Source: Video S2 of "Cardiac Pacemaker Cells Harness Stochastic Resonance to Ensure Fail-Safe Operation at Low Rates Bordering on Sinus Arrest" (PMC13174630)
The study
The authors ask how heterogeneous and noisy signals contribute to heartbeat generation in the sinoatrial node (SAN), the heart's pacemaker. They combine calcium imaging of intact mouse SAN tissue, recordings from isolated rabbit SAN cells given sine-wave or noise currents, and numerical models.

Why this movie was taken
It is part of the basic description of calcium activity in intact, untreated SAN tissue, at high magnification in a region of the central SAN. Imaging was by high-speed sCMOS camera; the calcium indicator is Fluo-4 (stated for the companion preparation, presumably the same here), shown in grey, brighter when calcium rises. Panel A (top): the original recording. Panel B (bottom): the same recording with pink marking pixels that the authors' PCA-based algorithm classifies as local calcium release, after subtracting the tissue-wide component linked to action potentials. Frame rate, playback speed and scale are not stated; no clock is printed.

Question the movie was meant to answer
What calcium activity is present across the central SAN, and how is it distributed in space and time?

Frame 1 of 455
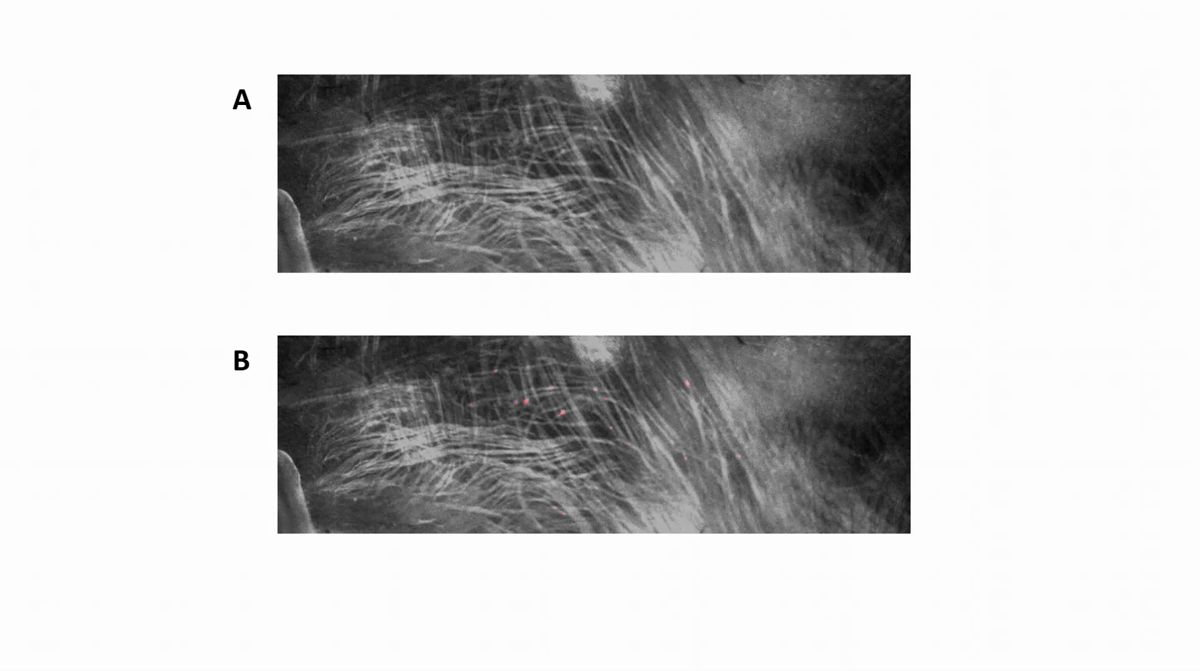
The mouse sinoatrial node sets the heartbeat through a network of thin, elongated pacemaker cells. Here they form a dense bundle of roughly parallel strands, a looser meshwork of crossing strands beside it, and oblique strands running toward more diffuse tissue. From other work, each cell depolarises spontaneously between beats as HCN channels carry inward current, while ryanodine receptors release calcium locally from the sarcoplasmic reticulum. The sodium-calcium exchanger extrudes that calcium and brings in net positive charge, helping the membrane reach threshold. L-type channels then open, calcium rises throughout the cell, and gap junctions help carry excitation to its neighbours. SERCA refills the store for the next cycle.

The recording asks whether this activity is uniform or varies from cell to cell. Already, about a dozen tiny sites are marked as local release, each covering a small part of a strand. Most lie in the loose meshwork, with a few along the oblique strands and almost none in the dense bundle, so release is patchy at this instant. Most strands are bright with Fluo-4, which would fit an action-potential calcium transient in progress. Brightness also reflects dye loading and tissue thickness, so one frame cannot place the tissue in its beat cycle.

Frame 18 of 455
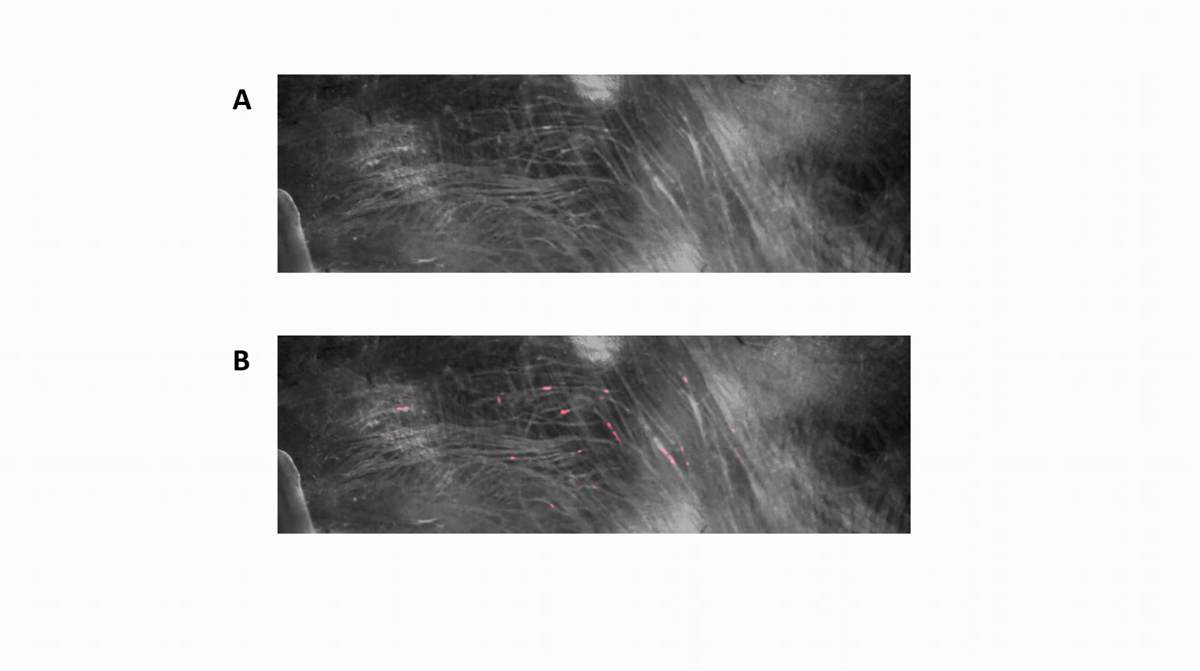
The pacemaker cells are clearing calcium after a shared beat. Fluo-4 dims across nearly all strands, most strongly in the dense bundle, falling quickly at first and then levelling off, so the first frame caught an action-potential calcium transient. From other work, SERCA pumps most of this calcium back into the store and the sodium-calcium exchanger extrudes the rest.

The decline is not uniform. As the common signal falls, marked sites multiply, including a cluster in the dense bundle that soon shrinks to a few spots. A patch on one oblique strand stays bright in the raw recording after its neighbours have dimmed, through prolonged release or slow clearance.

A few other sites do not quite stay put. One on an upper meshwork strand keeps its excess while edging along the strand toward the end of the bundle away from the oblique strands. Calcium that was only being cleared should fade in place, so release may be passing from one cluster of ryanodine receptors to the next, though the shift is still small.

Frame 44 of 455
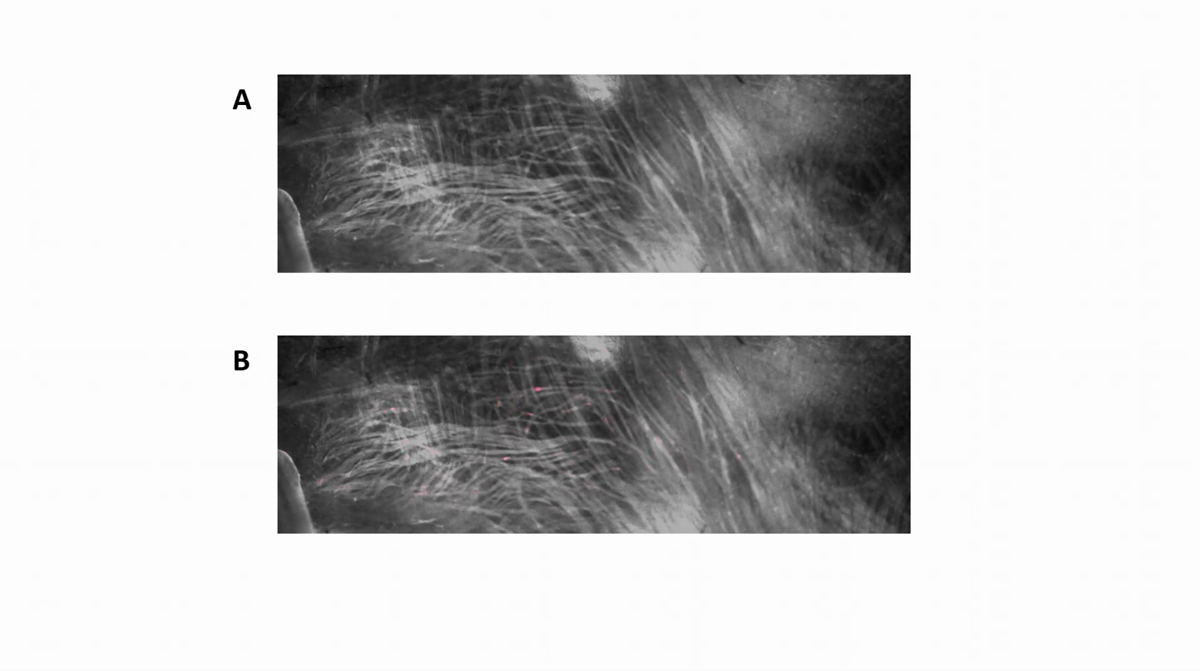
The pacemaker cells complete a beat and begin another. Fluo-4 rises quickly along the bundle and meshwork, declines more slowly, then rises again by the current frame. The speed and spread fit action potentials opening L-type channels and recruiting ryanodine receptors across coupled cells. The end of the bundle away from the oblique strands rises and dims earliest. Many strands nearer the oblique tissue then gain marked sites, which thin out before the next rise, as late activation or a longer transient would produce.

Another kind of activity runs beneath the beat. Several sites creep along their strands: the upper meshwork site continues toward the bundle's far end, one on a lower bundle strand does the same, and a meshwork site moves the opposite way. Each covers about its own length in a beat, and the upstroke passes without resetting them. This fits slow calcium waves, in which release from one ryanodine-receptor cluster triggers its neighbour by calcium-induced calcium release, as local releases propagate in isolated pacemaker cells (PMC11592670). Slow SERCA clearance alone would leave calcium fading in place. Total marking falls before the new beat, so nothing here shows the waves triggering it.

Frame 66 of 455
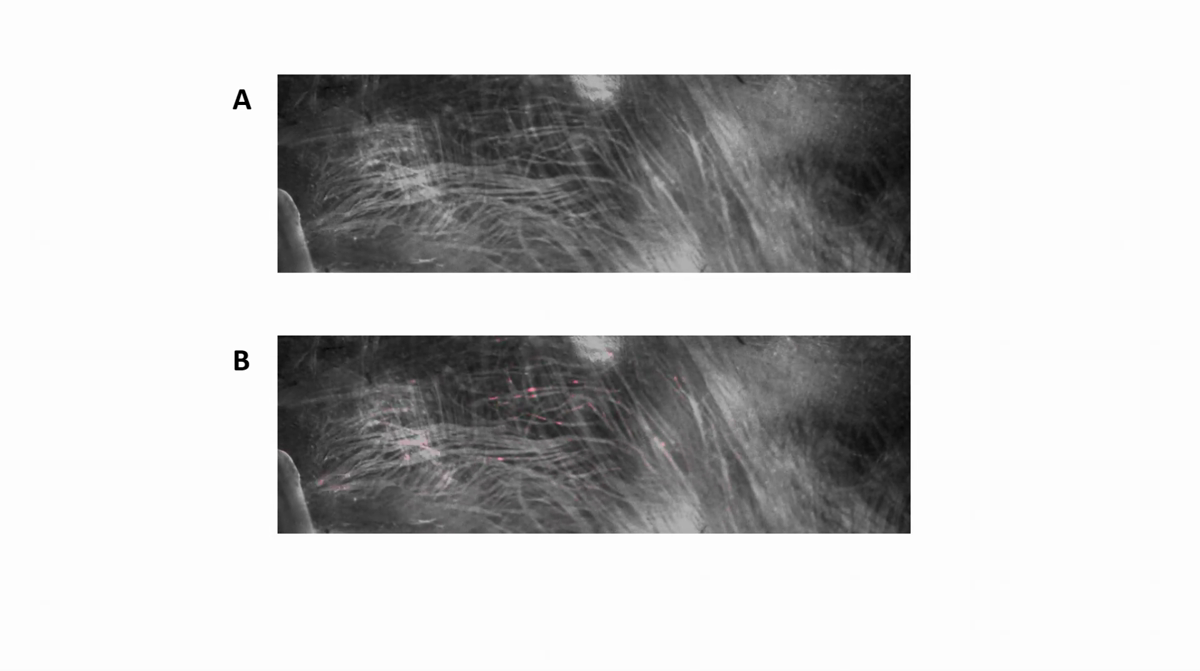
The pacemaker cells finish one beat and start the next about 22 frames after the last rise, and the order of events suggests that excitation crosses the tissue. Calcium fills the bundle, then falls first at the end away from the oblique strands. Marked sites gather at the opposite end, then a prominent group in the oblique strands outlasts them. As the new beat starts, the far end brightens first and gains its own marks while the rest is still dim.

This sequence favours staggered activation, probably through gap junctions, as part of the bundle's marked pattern: cells that fire early or late would differ from the shared signal even without spontaneous release. The oblique patch, weak in the beat before, is strong again in this one.

The meshwork sites marked through the dim phase are mostly the slow waves seen earlier, still travelling, joined by new ones on neighbouring strands. Their progress points to ryanodine-receptor release handed along each strand, with residual calcium a poor explanation. The early-rising end need not be the pacemaker, since excitation could enter from outside the field.

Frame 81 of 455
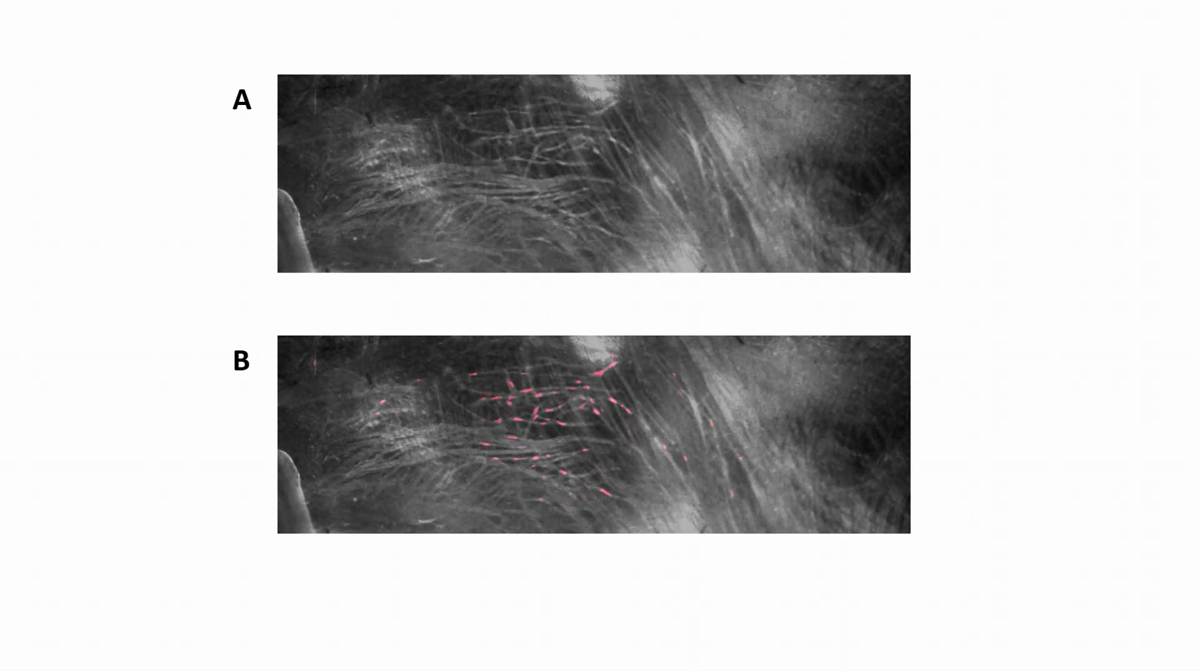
The pacemaker cells pass the peak of this beat and clear calcium, and the meshwork now lags the bundle. Fluo-4 peaks within about three frames, then falls over the next dozen. At the peak the far end of the bundle loses its marks and only a few meshwork sites remain, probably because most cells now follow the shared signal; release need not have stopped.

As the far end dims, marks appear in the half of the bundle nearer the oblique strands and multiply through the meshwork. The bundle then loses many of its marks while the meshwork keeps most. Meshwork strands also stand out against the dimmed bundle in the raw recording, so their excess calcium is not purely a product of subtraction.

Two processes seem to mix here. The bundle's marks come and go with the beat, as late excitation or a longer transient would produce. Several meshwork sites are slow waves that stay marked through the peak and keep moving along their strands, and more have joined them, so the meshwork is unusually busy. The oblique patch is weak this time.

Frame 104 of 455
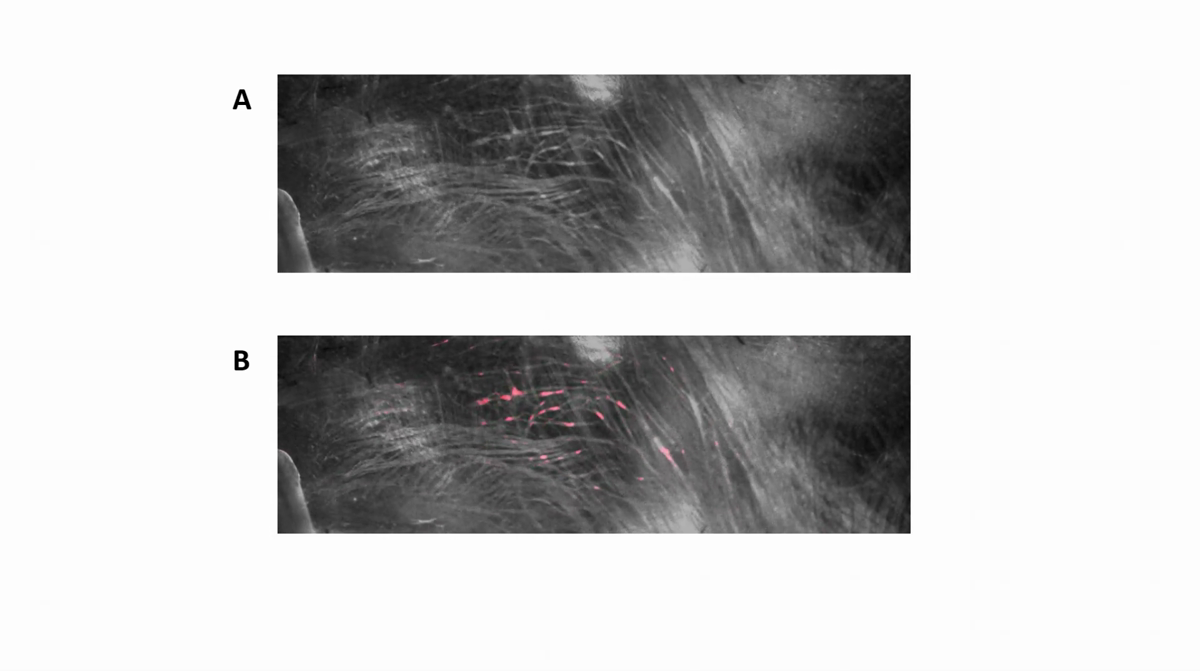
The pacemaker cells fire another beat about 23 frames after the last, but the meshwork does not repeat its previous calcium pattern exactly. The shared sequence returns: the bundle's far end brightens and gains marks first, calcium fills the bundle, and excess then appears in its nearer half and the meshwork as the far end dims. This regular order supports a repeated excitation path.

The local map changes because the meshwork's slow waves keep moving through the beat. At nearly the same point in the decline, the previous beat left many small meshwork sites. This one leaves fewer, larger patches that run along strands, partly where waves on the upper meshwork strand approach each other from opposite directions. A streak beside the bright tissue patch, prominent last time, has almost vanished.

Some of these patches were brightening in the raw recording while the shared signal was still falling before the upstroke. That needs fresh calcium, probably from ryanodine receptors, and cannot be slow SERCA clearance. The oblique patch is strong again after a weak beat, the third such turn so far.

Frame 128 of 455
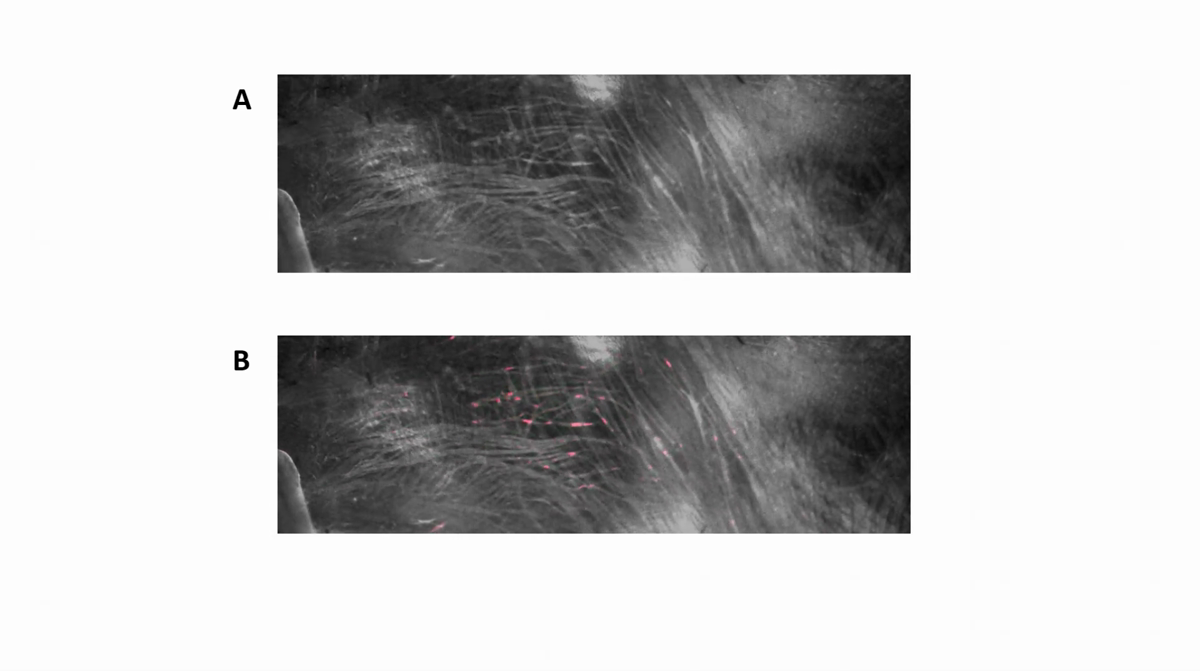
The pacemaker cells run another full beat, again about 23 frames after the last, with excitation keeping its path while the meshwork changes its local pattern again. The bundle's far end brightens and gains marks first, the whole bundle then fills, and excess calcium next appears in its nearer half before thinning to leave mainly meshwork sites.

The large patches from the previous beat shrink around the peak and are largely gone during this decline. On the upper meshwork strand, two slow waves have come close together and are fading. On a lower meshwork strand another wave, small in the previous beat, now forms a bright streak travelling toward the oblique tissue, also visible in the raw recording. A curved strand that was strongly marked is now nearly clear.

The meshwork map therefore changes from beat to beat because waves start, travel and end on their own schedule. The oblique patch behaves differently. It stays in place, and it is weak again after its strong beat, so it has taken strong and weak turns without exception so far. That suggests local alternation of its calcium release.

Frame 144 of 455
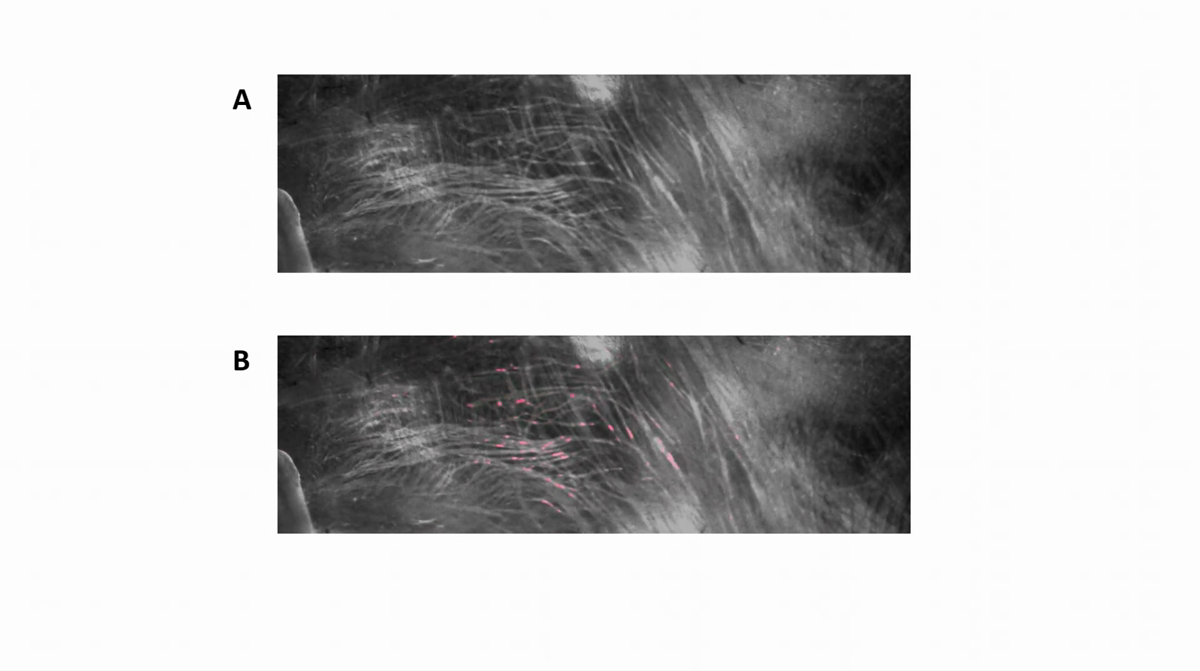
The pacemaker cells finish one cycle and fire again about 23 frames after the last beat, so the rhythm holds steady while local calcium differs between strands. On the upper meshwork strand, the two slow waves that approached each other have met and gone out, as expected if each leaves ryanodine receptors refractory, or stores emptied, behind it. The lower-strand streak keeps advancing and is still brightening locally in the raw recording just before the upstroke, so it is active release and not slow SERCA clearance. It stays on its own strand, far from the end of the bundle that fires first, and nothing here shows it triggering the beat.

The upstroke then fills the bundle within about three frames, and most marks vanish. The streak's strand remains visibly bright in the raw recording as its mark shrinks, so the loss reflects the rising shared signal more than falling local calcium.

As calcium falls, excess returns in the bundle's nearer half and along curved strands below it, then strengthens in an oblique strand. The oblique patch is strong again, on schedule for its alternation.

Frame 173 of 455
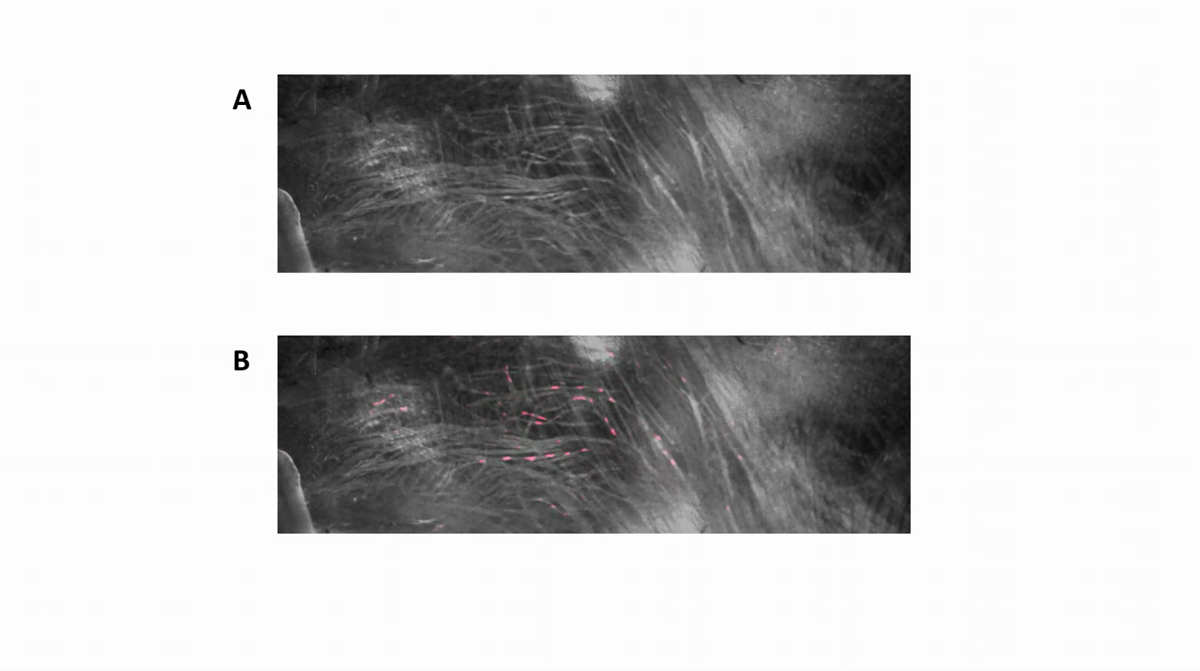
The pacemaker cells clear one calcium transient, fire again at about the same interval, and then release or retain calcium along a different set of strands. Before the upstroke, marked sites dwindle to a few in the meshwork, bundle and oblique strands, again without a tissue-wide build-up that would point to local release triggering the beat.

The slow waves supply much of the change of place. The lower meshwork streak has ended, and a new wave starts on the upper meshwork strand where an earlier one ran, heading the same way. Others advance along a curved strand and a lower bundle strand, the latter adding to the row of sites that outlasts the rest of the bundle. A small cluster also appears at the far end during the decline, where early-firing cells should already have dropped below the shared signal, so extra release is likely there.

The oblique patch is weak this time, continuing its strict strong-weak sequence. Some central bundle strands take the opposite turn: they are marked in the beats when the patch is weak and clear when it is strong. Neighbouring strands can therefore alternate out of step while sharing one rhythm.

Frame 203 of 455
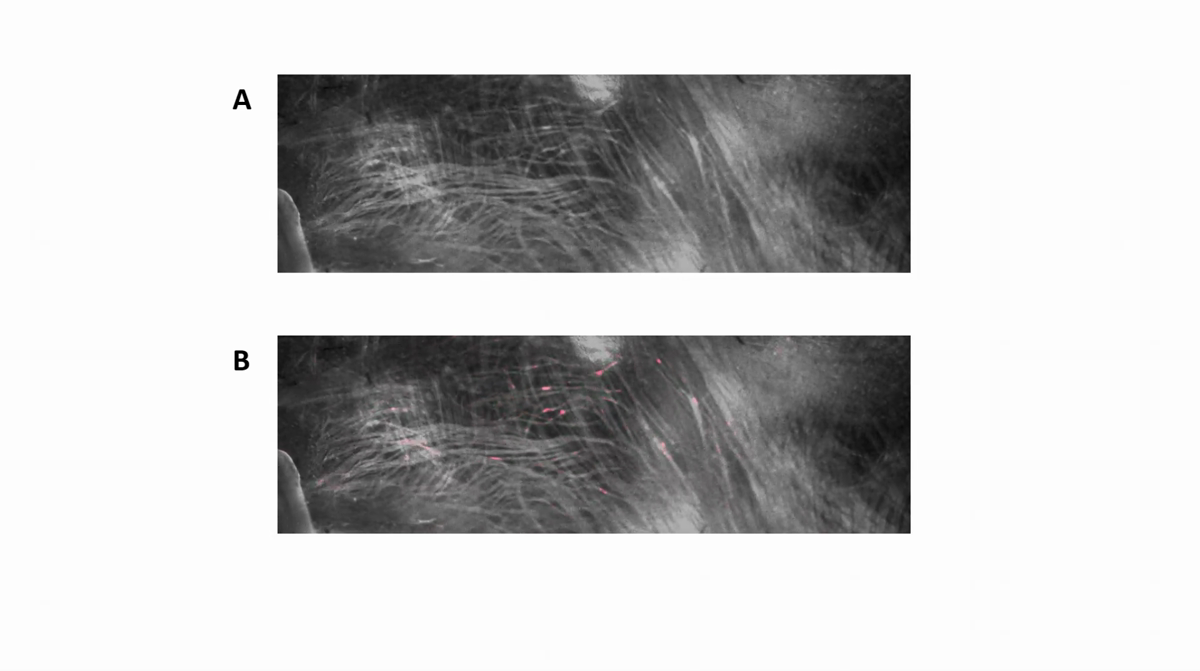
The pacemaker cells complete another cycle and begin the next about 23 frames later, again brightening first at the bundle's far end. Fluo-4 peaks across the bundle within about three frames; excess calcium then appears in its nearer half and the adjoining oblique strands, the same late regions as before.

Within this repeated sequence, different strands hold the excess. The row along the lower bundle strand has thinned to a few sites, including a slow wave still creeping toward the far end, where the earlier cluster is reduced to a short streak. The waves on the upper meshwork and curved strands have each moved on by about their own length. A streak beside the bright tissue patch, last seen five beats ago, returns and lasts into the new upstroke, so that strand may refill and release on a cycle several beats long.

The oblique patch is strong again, keeping its alternation. Some meshwork sites brighten slightly in the raw recording before the upstroke, as advancing waves would. The first rise occurs away from them and total marking falls beforehand, so they show no sign of starting this beat.

